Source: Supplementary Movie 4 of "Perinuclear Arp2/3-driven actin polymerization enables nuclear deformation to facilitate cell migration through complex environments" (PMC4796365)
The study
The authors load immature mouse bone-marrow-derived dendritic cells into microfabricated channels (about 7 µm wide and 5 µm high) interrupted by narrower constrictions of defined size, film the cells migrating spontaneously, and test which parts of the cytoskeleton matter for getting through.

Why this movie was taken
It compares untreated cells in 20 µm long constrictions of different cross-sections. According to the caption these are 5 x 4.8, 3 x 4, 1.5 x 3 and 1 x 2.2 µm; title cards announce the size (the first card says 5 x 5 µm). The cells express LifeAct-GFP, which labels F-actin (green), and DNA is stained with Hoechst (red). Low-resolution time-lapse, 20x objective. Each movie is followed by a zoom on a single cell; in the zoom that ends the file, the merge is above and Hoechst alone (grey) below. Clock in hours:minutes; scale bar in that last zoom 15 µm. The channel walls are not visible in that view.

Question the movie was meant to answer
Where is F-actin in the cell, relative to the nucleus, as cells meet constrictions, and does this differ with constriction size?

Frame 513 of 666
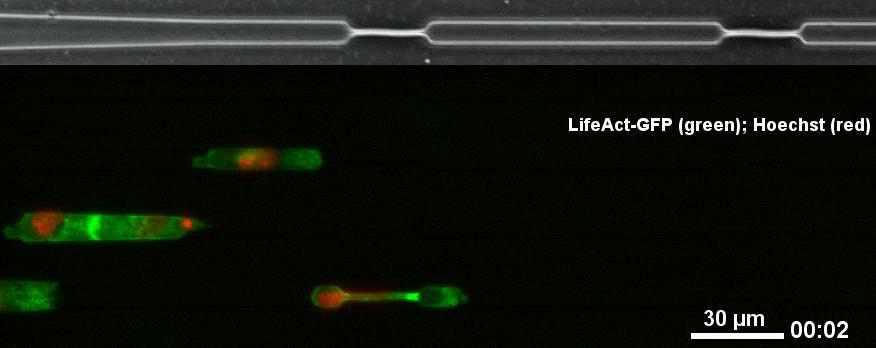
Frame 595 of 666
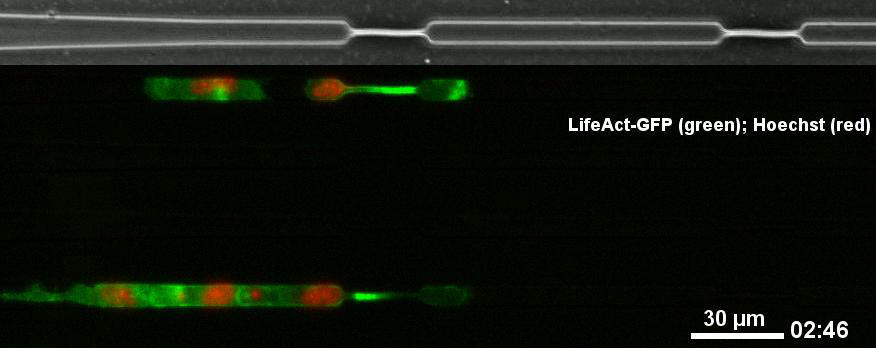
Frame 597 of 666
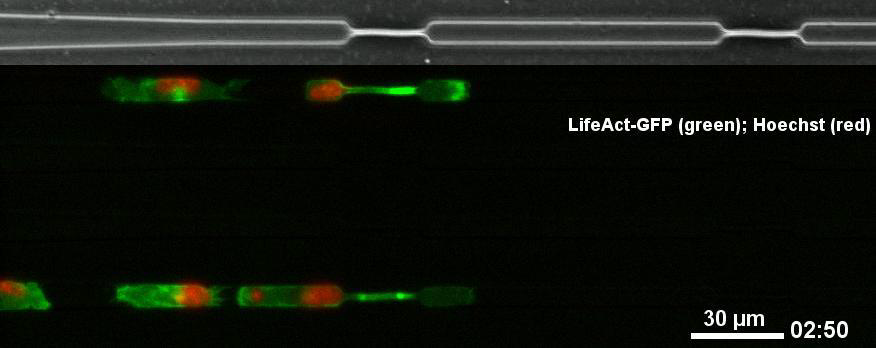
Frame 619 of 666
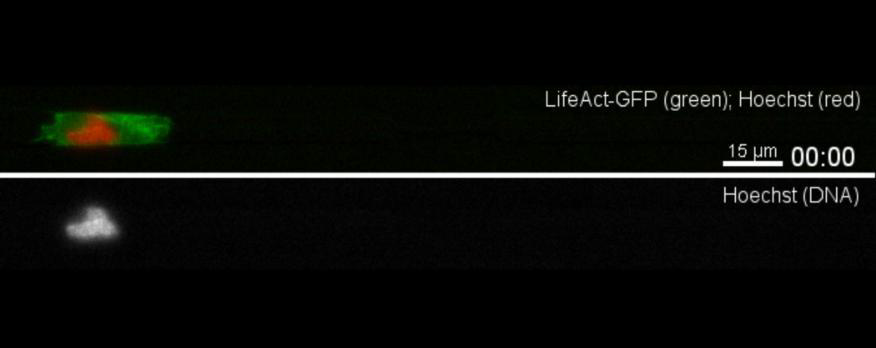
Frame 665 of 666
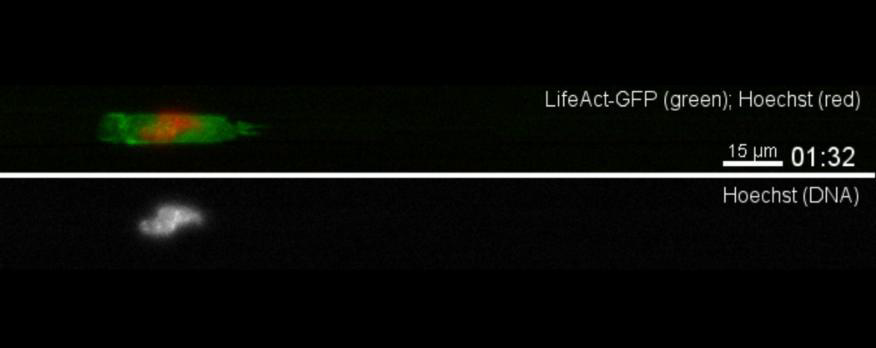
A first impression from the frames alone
A nucleus flows back after its rear lobe has nearly emptied, which passive relaxation does not easily explain. The rear lobe holds only about a tenth of the Hoechst signal at 01:04 and the front lobe about 40%, yet by 01:12 the whole nucleus is back before the entrance. If the nucleus behaved as a passive elastic bag under surface tension, the smaller lobe would be expected to empty into the larger one, completing passage. Backflow into the smaller lobe therefore suggests an active backward pull or push, such as front contraction, rear-directed traction after repolarisation, or loss of a forward force holding a pressure difference. LifeAct ahead of the tip dims at 01:08, together with the reversal; cause and consequence cannot be separated at 4 min sampling. The same cell probably appears in the wide view, so this counts as one case.

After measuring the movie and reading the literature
Nearly threaded nucleus backs out of narrow gap
An immune cell had squeezed almost 90% of its DNA past the entrance of a very narrow gap when the nucleus slid all the way back; three other untreated cells in the same movie did something similar at a slightly wider gap, and why it happens is untested.

The cause is untested: no movie opened inhibits anything at the dumbbell stage, and decoded sampling is 2 to 4 min. What follows is first what is seen.

A dendritic cell at a 1 x 2.2 um constriction put most of its nucleus through and lost it all backward. At 01:04 12% of Hoechst lay before the entrance and 41% beyond the straight part; by 01:12 all was back, total unchanged. The wide view shows the same cell at intermediate times: at about 01:10 the rear lobe had swollen and the front lobe was nearly empty. This is one event.

It is not alone. Three cells in the 1.5 um section withdrew with 12, 20 and 21% at the rear. With matched cuts, the front lobe was larger than the rear in 3 of 4 cells (inner cut) or 2 of 4 (outer cut). Three of the four had no cell in contact behind, so the queue behind the focal cell is not required, although its follower was backing off at the time. One further cell, in non-adhesive channels, withdrew with about a quarter at the rear. These cells were chosen because they withdrew; I have no rate.

Several measurements go against a simple active-reversal story. Front shortening clearly came first only in the focal cell, by under 2 um; one front was flat and one advanced. LifeAct beyond the exit did not dim, contrary to the first reader. After returning, the focal cell stayed near the entrance for 16 min with actin still in the constriction. Blebbistatin did not alter the paper's non-passage time, though myosin IIA loss lengthened it.

I infer loss or reversal of the forward push, then whole-cell reversal, at about 60%; mainly passive recoil at 25%. The argument that a passive bag must empty its smaller lobe is weak: in two cells it depends on where the lobe is cut, and Hoechst does not report envelope tension.

The source paper defines non-passing cells as moving backward, shows a shallow 1 um withdrawal and plots non-passing nuclear fronts past the exit at 2 um. Its Supplementary Fig. 6 sequences all pass. Its statement that only a small fraction engages at 1 um has this one exception. The nearest other papers opened describe forward recoil (PMC6627020) and full back-and-forth transitions (PMC11338266). What is left as new is the extent and timing of late withdrawal in four cells, an extreme of a known behaviour.

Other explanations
1. Mainly passive recoil of a stretched nucleus after the forward force drops: about 25%. For: the focal nucleus snaps back within about 6 min, then the cell lingers with a forward protrusion. In 2 of 4 cells the rear lobe is the larger by the outer cut, so even the reader's droplet rule allows return. Hoechst shows chromatin, not envelope tension, and drag, lamina rupture and pressure are unknown. Against: in 2 of 4 cells the front lobe is at least as large by both cuts, and the focal nucleus had stalled at .12-.14 rear for about 12 min, not what a freely relaxing droplet should do.
2. The cell behind pulls, or changes pressure as it backs off: about 10% as main cause. For: it touches the focal cell from about 00:48; its nucleus drifts from x=281 to 265 by 01:08, changes shape at 01:04-01:06 and is at 207 by 01:12. Against: 3 of 4 late withdrawals have no cell in contact behind.
3. Front myosin contraction pushing back: a version of the best explanation; LifeAct does not report contraction and myosin was not imaged in this cell.
4. Splice, swap, saturation or bleaching: under 3%. Zoom Hoechst total is steady and the wide view gives continuous intermediates.

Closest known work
PMC4796365 (source, opened): the nearest. Same cells, non-passing cells move backward, nuclear fronts plotted past the exit at 2 um. New: how little remains behind (12-21% in 4 cells), the timing, and one such case at 1 um. PMC6627020 (passages opened): nuclear recoil, but forward after passage, HT1080. PMC11338266 (one passage opened): complete transitions in both directions through hydrogel channels; no aborted dumbbell in the passage found. PMC9376816 and PMC8177636 (abstracts only): droplet and elastic models of nuclear deformation; withdrawal not mentioned in the abstracts.

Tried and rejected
Rejected: splice or cell swap, DNA loss; tip LifeAct dimming as a trigger; need for a queue or for 1 um. Withdrawn from my first version: that front retraction generally leads (1 of 4), that the focal cell promptly leaves (it lingers 16 min), and that uncorrected cuts show the focal cell as typical or unique (the inner and outer cuts disagree). Non-adhesive case: only one cell, so it only suggests that adhesion is not essential. No movie opened shows acute inhibition at the dumbbell stage.

